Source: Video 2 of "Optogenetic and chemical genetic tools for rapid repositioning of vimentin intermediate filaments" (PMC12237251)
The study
The authors build tools that attach microtubule motors to vimentin filaments on demand, with a drug or with light, and examine what happens to vimentin and other cell structures.

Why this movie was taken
It tests the drug version with a plus-end-directed motor. COS-7 cells co-express Vim-mCh-FKBP (vimentin with mCherry and FKBP) and HA-KIF5A-FRB (a kinesin-1 motor fragment, not visible here). Rapalog makes FKBP and FRB bind, so it should link motor to vimentin. Microtubule plus ends mostly point towards the cell edge in cells with a radial array. Single panel, live spinning disc imaging; the label shows the Vim-mCh-FKBP signal, which appears in inverted grey (darker means more signal). Parts of other cells are also in view. The clock is hh:mm:ss, from 00:00:00 to 01:10:00; rapalog is added at 10 min and marked "+ Rapalog". Frames are about 10 s apart if evenly spaced. Scale bar 20 µm.

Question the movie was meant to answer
Does the distribution of tagged vimentin change after rapalog is added, and if so how, where and how fast?

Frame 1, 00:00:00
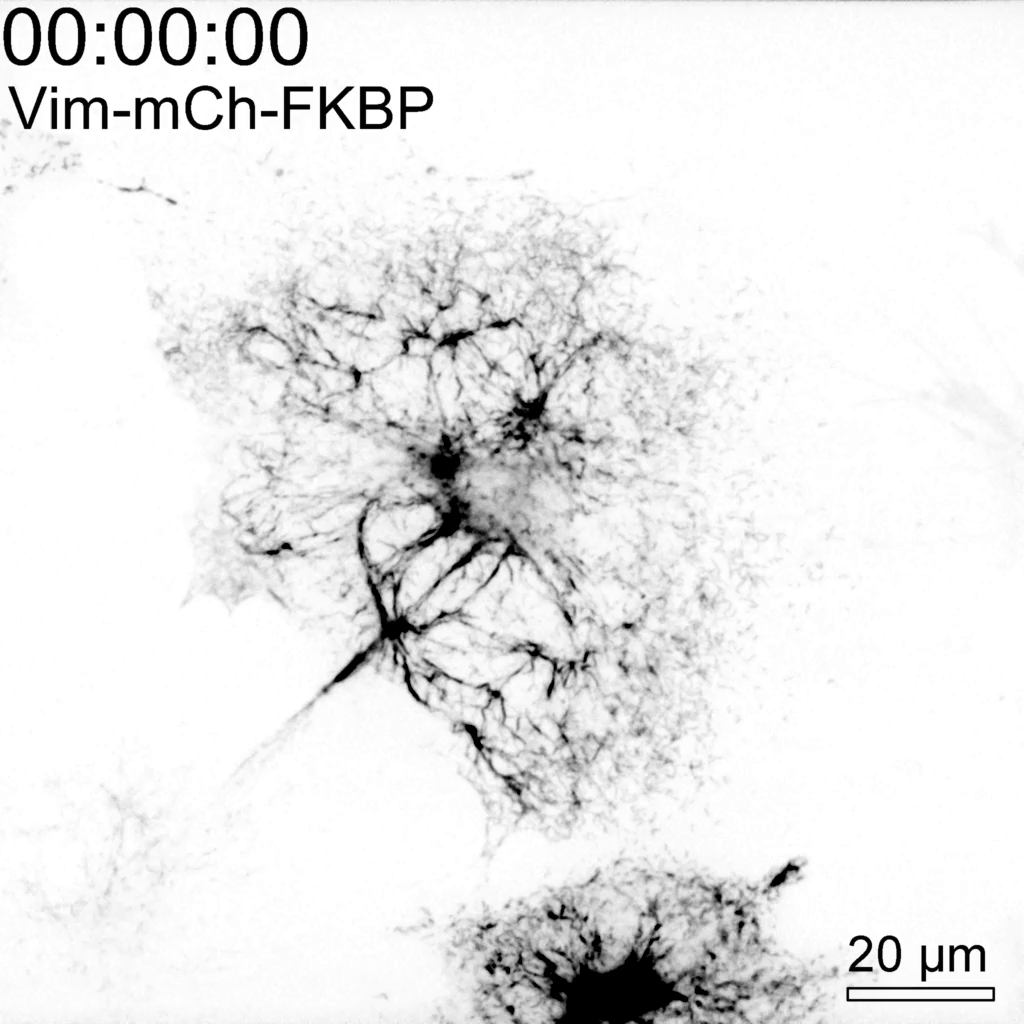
Vimentin assembles into apolar intermediate filaments that form a resilient network around the nucleus and out through the cytoplasm. In other cells, endogenous kinesin-1 and dynein move these filaments both ways along microtubules, while crosslinks to actin and other structures restrain them, so the network's spread reflects a balance of forces. This experiment is set to tip that balance: rapalog should couple the kinesin-1 fragment to FKBP on vimentin, and the motors should then pull toward microtubule plus ends, mostly outward if the array is radial.

No rapalog is present yet, so this is the uncoupled baseline. Vimentin in the central COS-7 cell spreads over roughly 90 µm. Dense clumps sit beside a hazy central region, perhaps organelle-rich cytoplasm next to the nucleus or part of the nuclear area, and thick bundles run from there to a node near one edge and into a thin, tapering process. Near the process, wavy filaments reach a sharp cell margin. On the opposite side they thin out about 35-40 µm from the centre without revealing an edge, so vimentin-poor cytoplasm may lie beyond. The test is whether the centre empties and the outer cytoplasm gains. The strongly labelled neighbour keeps a much denser central mass with filaments radiating from it, while other cells are faint, probably expressing little tagged vimentin. Motor level in each cell cannot be seen.

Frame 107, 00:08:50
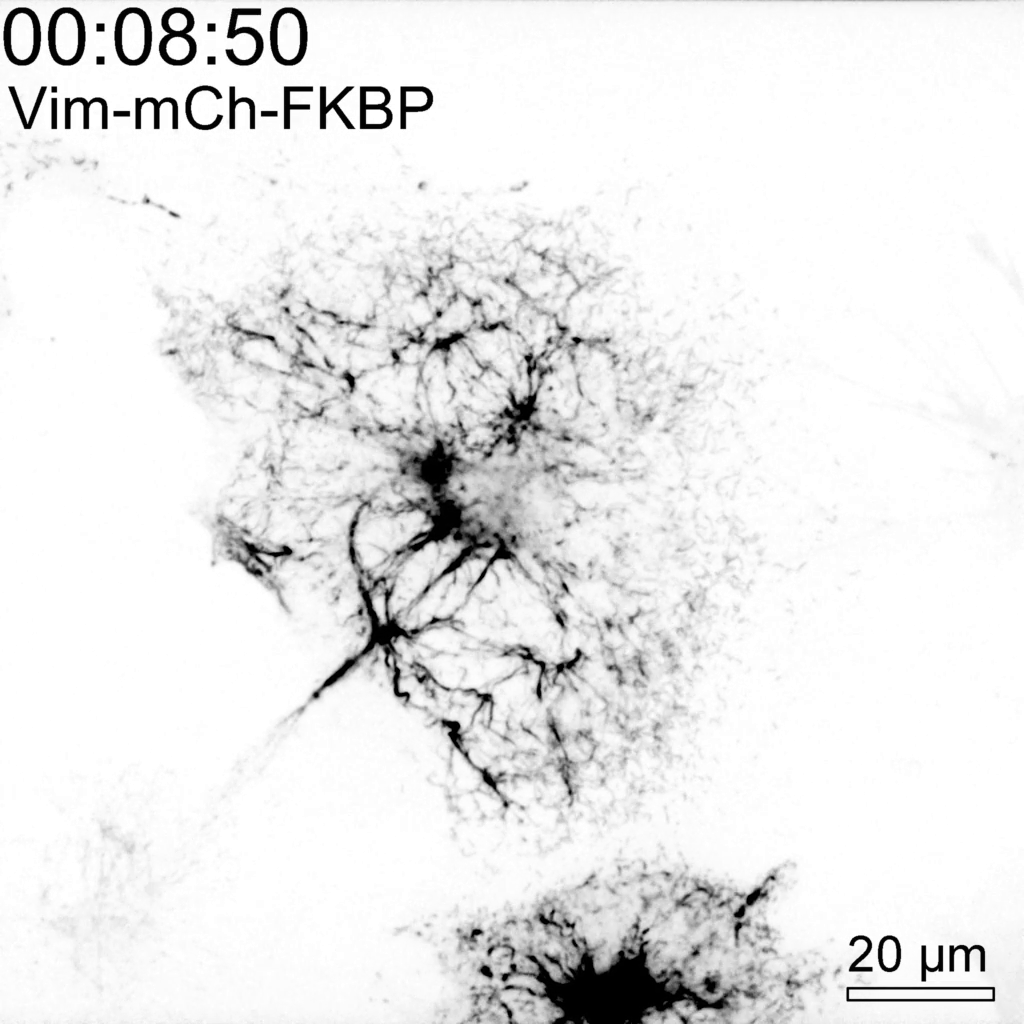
Without rapalog, the vimentin network keeps its overall layout while being locally remodelled, so this is the cell's own background activity. The two dense juxtanuclear clumps, the hazy centre, and the thick bundles converging on the node at the base of the process all persist through nearly 9 min, with shifts of only a micrometre or two. The fine peripheral filaments rearrange more, and a longer bundle appears in the lower lobe. This is probably ordinary transport by endogenous motors, plus bending and sliding, with the thick bundles held back by crosslinks.

The clearest change is at one side margin, where a faint lamella draws in and vimentin there gathers into a dense, branched bundle, mostly in the second half of the interval. Edge retraction, perhaps actomyosin-driven, could compact filaments already present, so local peripheral darkening alone will not prove kinesin pulling. The neighbour also keeps its dense centre. A rapalog response must therefore exceed this slow, local drift and deplete the centre.

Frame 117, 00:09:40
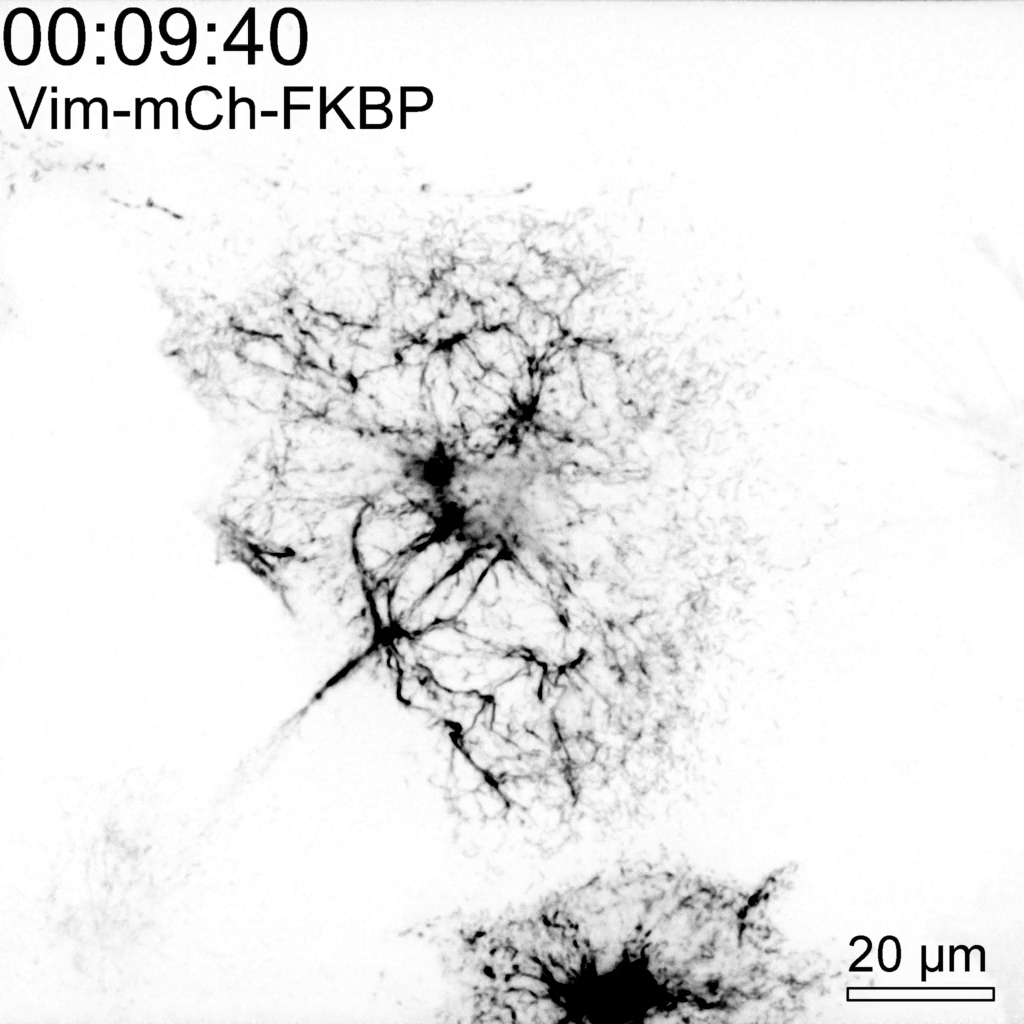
The vimentin network is essentially at steady state in these last 50 s before rapalog. The two juxtanuclear clumps, the hazy centre, the thick bundles and their node at the base of the process all persist. Only the fine peripheral filaments flicker and rearrange over short distances, with no net outward flow. The bundle compacted at the retracting side margin also keeps its shape, so that retraction shows no clear further progress here. The neighbour keeps its dense centre too.

The whole field shifts by roughly half a micrometre and some faint filaments lose contrast, probably from stage or focus drift rather than transport.

This stability shows that FKBP-tagged vimentin and the motor fragment, if present, do not visibly redistribute the network without the linker. The central clumps are probably held by entanglement and crosslinks, with endogenous motor forces roughly balanced, so recruited kinesin would have to overcome that restraint. This is the immediate reference for timing any response.

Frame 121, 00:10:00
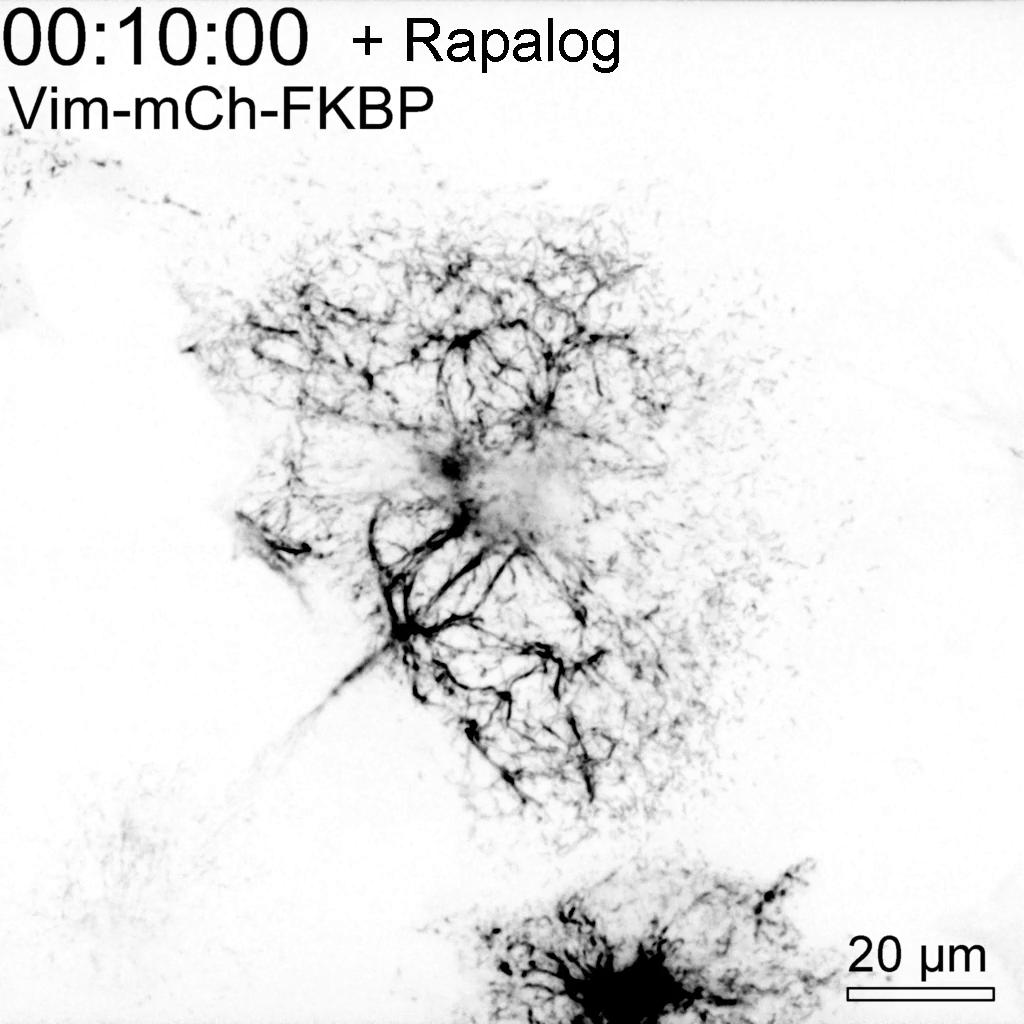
The vimentin network shows no convincing response to rapalog yet. Its arrangement at 09:50 still matches the pre-drug state, although the whole field has already moved almost 1 µm. At 10:00, as the drug is marked, every cell moves together by a further 1.5 µm, about 2.3 µm in all. A common shift fits a nudge of the dish during addition rather than motor transport, which would spread filaments outward from each cell's centre.

The two juxtanuclear clumps and the star-shaped cluster beyond the hazy centre become paler in the last step, while nearby thin filaments look crisper and the tapering process fades. This is most likely a focus shift, probably toward the flat part of the cell, so it should not be counted as central depletion. The node, its thick bundles and the compacted side bundle keep their arrangement, and the neighbour keeps its dense centre.

Rapalog must still enter the cell and join FKBP to FRB, so little redistribution is expected this soon. Because focus may have changed, central density in this frame is a weak reference.

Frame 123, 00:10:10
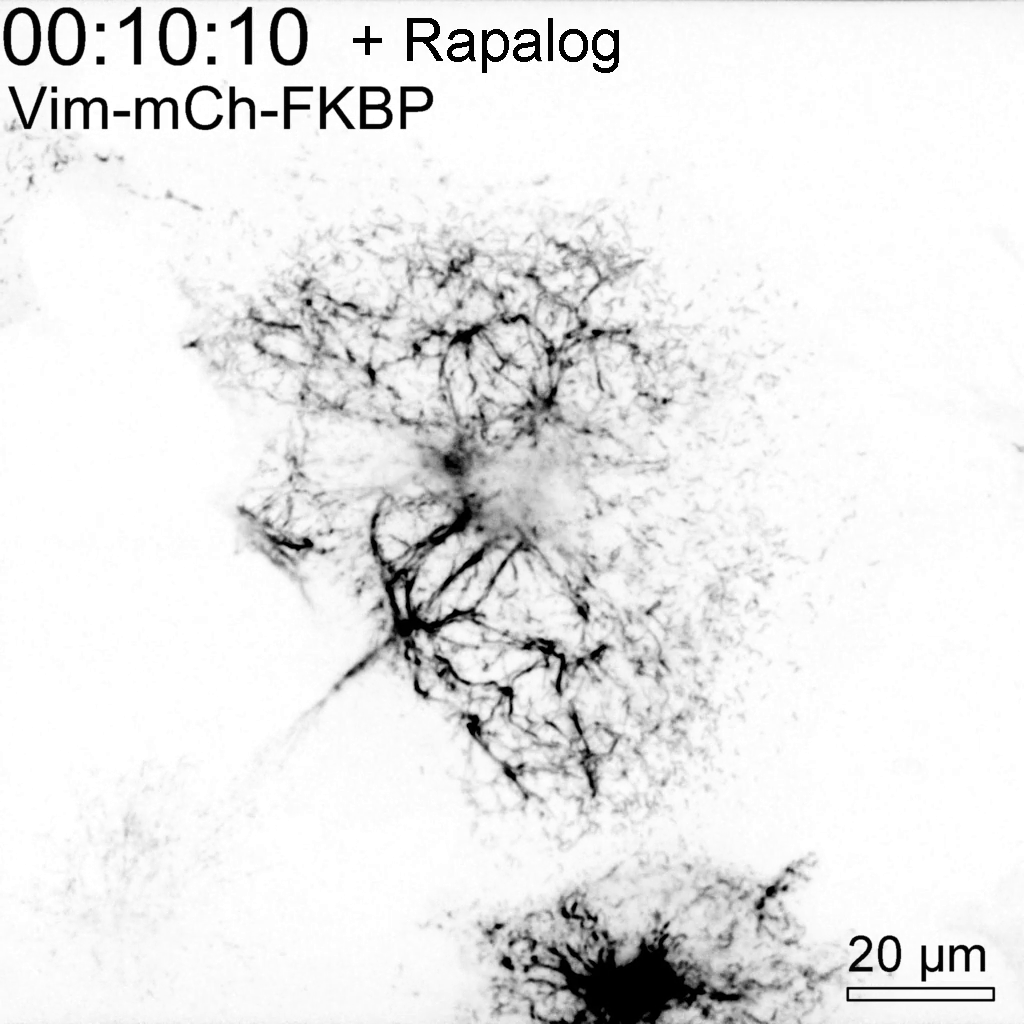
The vimentin network still shows no convincing kinesin-driven redistribution 10 s after rapalog is marked. The node, the thick bundles fanning from it, the compacted side bundle and the arched bundles beyond the hazy centre all keep their connections. The cells shift together by only about half to one micrometre, as expected if the dish is still settling, and no filaments stream outward.

The one change worth tracking is the upper juxtanuclear clump, whose compact core becomes paler and more granular while the lower clump changes little. This could be the first loosening of central vimentin, but the finest filaments at the far margin also fade, so a further focus change is the safer reading. The neighbour's centre stays dense.

Coupled kinesin-1 could carry a free filament several micrometres in 10 s, so the lack of outward flow suggests that too few motors are bound yet, or that the network still restrains them.

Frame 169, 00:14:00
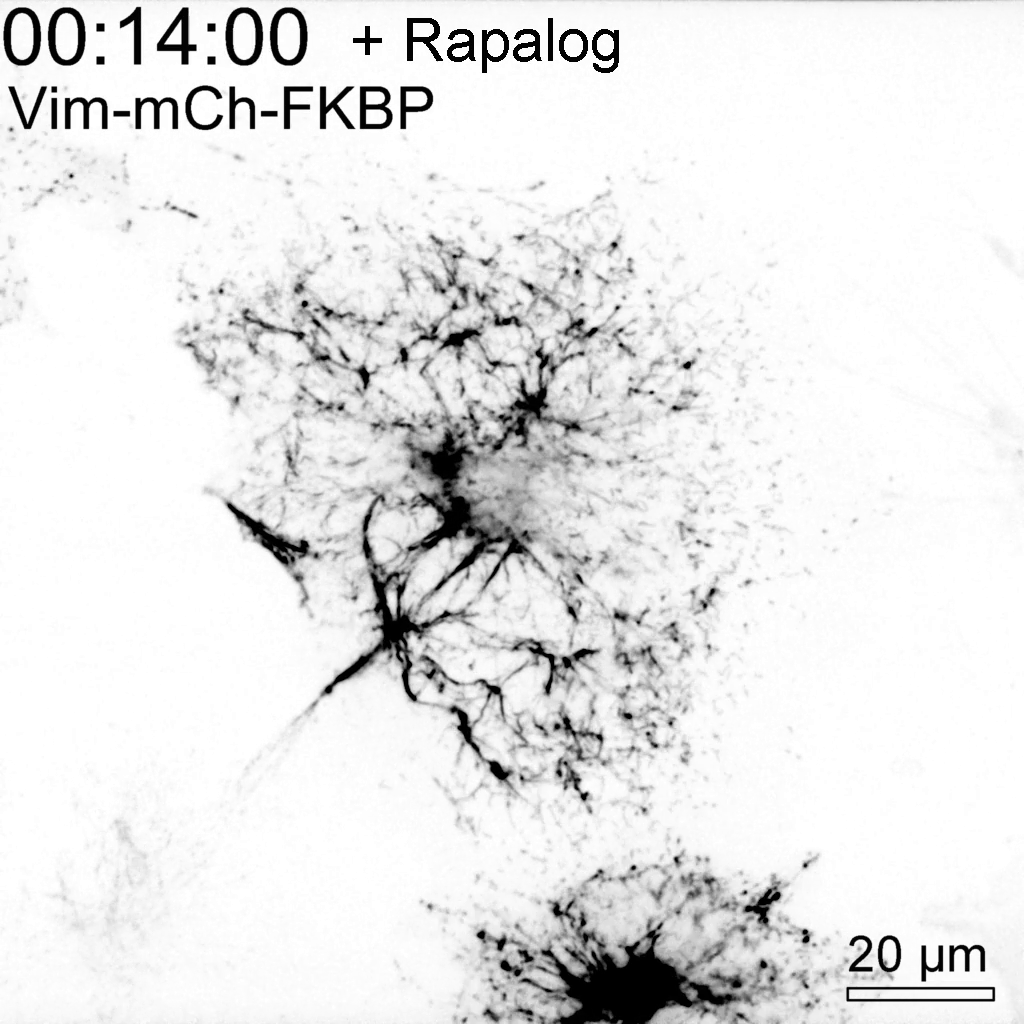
The vimentin network probably begins to feel recruited kinesin-1 over these 4 min, first where filaments are short and loosely held. In the outer cytoplasm, wavy filaments give way to small, dense dots and short clusters, clearest from about 12:40 onward. The neighbour does the same at its margin, with straighter strands running out from its dense mass. Beside the hazy centre, fine filaments thin out and lie more radially. Plus-end pulling along microtubules could align filaments, then gather them where tracks end or filaments snag; with motor and microtubules unseen, this remains an inference.

The centre does not empty. Both juxtanuclear clumps darken again, mostly by 12:00, which supports focus rather than loosening as the cause of the earlier paling. The node and its thick bundles persist, probably restrained by crosslinks and entanglement, while the arched bundles beyond the hazy centre fragment. The side bundle compacts further, but it was already doing so before rapalog.

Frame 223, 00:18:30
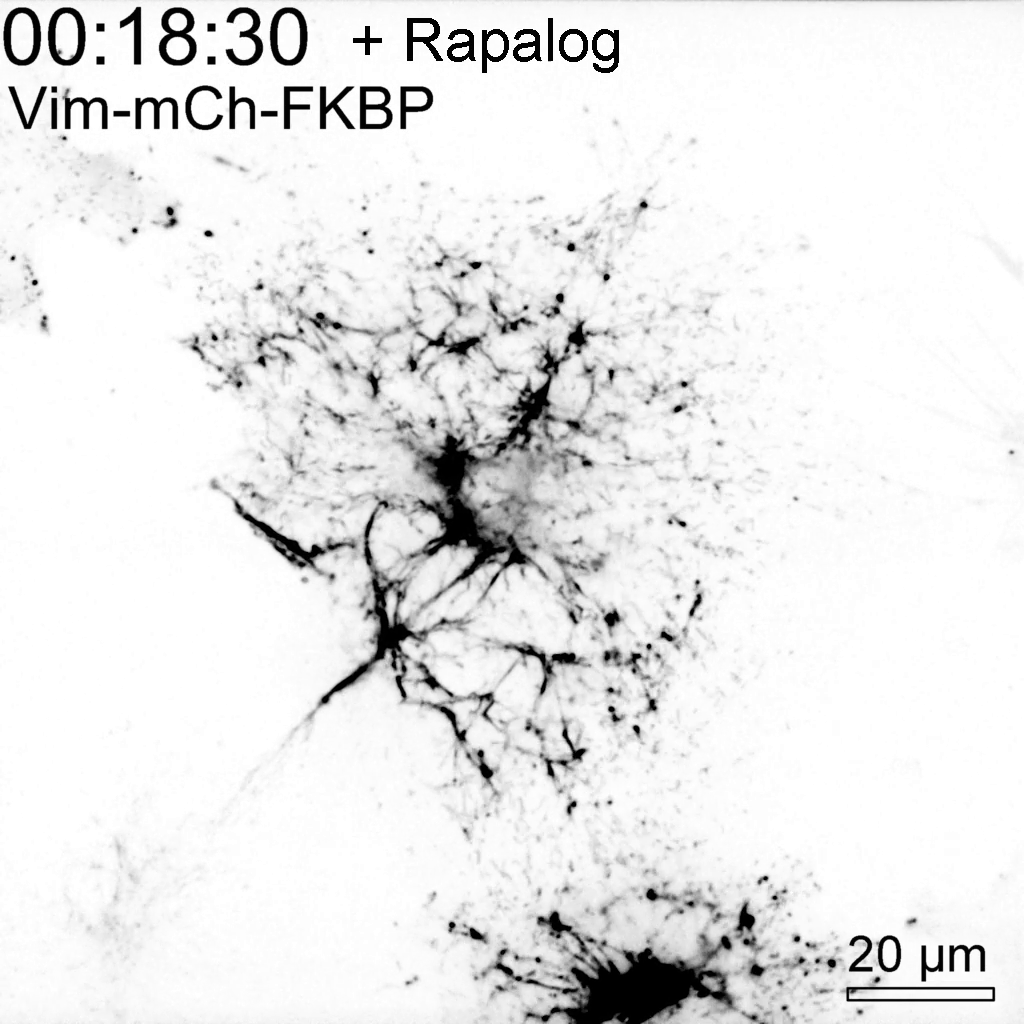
Kinesin-1 coupling now probably dominates the weakly anchored vimentin. Across the outer cytoplasm, fine wavy filaments keep giving way to fewer, larger, denser dots, most clearly in the lower lobe. The neighbour loses much of the meshwork between its dense mass and its margin as clumps grow there, and a third cell gains strong peripheral dots from about 16:20. The same change in several cells fits a drug effect better than local drift. Motor-bearing filaments may be bundling as they meet near track ends, though the microtubules are unseen.

A larger structure also yields: the star-shaped cluster draws out into a spindle pointing away from the hazy centre, mostly by 16:20, and links to a clump about 10 µm farther out. That suggests sustained outward pulling on a connected bundle.

The centre still does not empty. The juxtanuclear clumps become more compact and nearly continuous, and the node and its thick bundles hold, so entanglement or crosslinks probably still outweigh motor force there.

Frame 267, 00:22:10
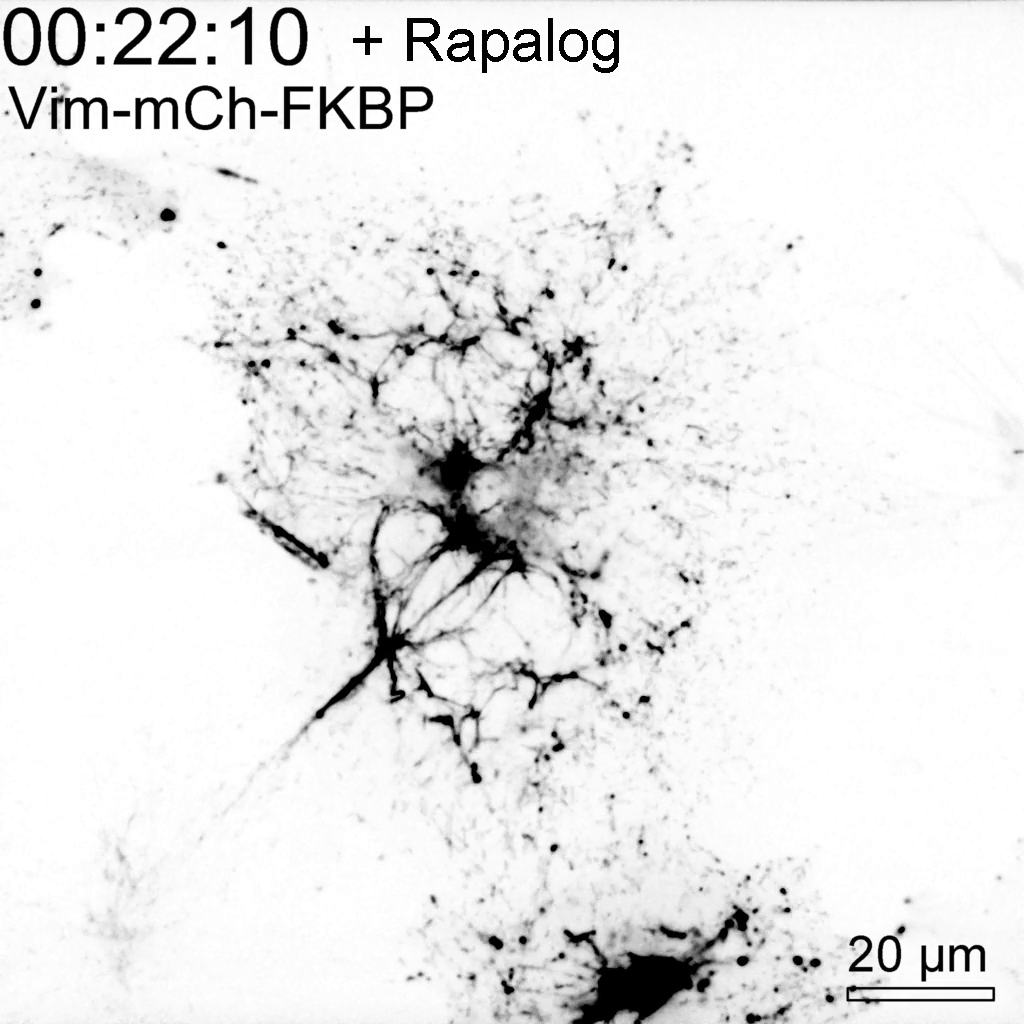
Motor pulling probably now breaks the weak links in the vimentin network, separating an outer population from an anchored core. In the lower lobe, the strands joining the node to the peripheral bundles thin and part, mostly after 20:20, leaving short, thick pieces. A few compact dots appear beyond them, consistent with outward transport, though most pieces stay put.

The neighbour also loses many of the spokes from its central mass, while separate round dots remain near its margin. In the third cell, adjacent dots give way to one larger, rounder aggregate by about 21:00, probably by coalescence; motor-driven crowding and filament entanglement could explain this.

The centre remains occupied. The juxtanuclear clumps persist, and the bundles running to the node become straighter and cleaner, as if under tension. The response is therefore still partial: loose vimentin fragments and aggregates, while the connected core resists.

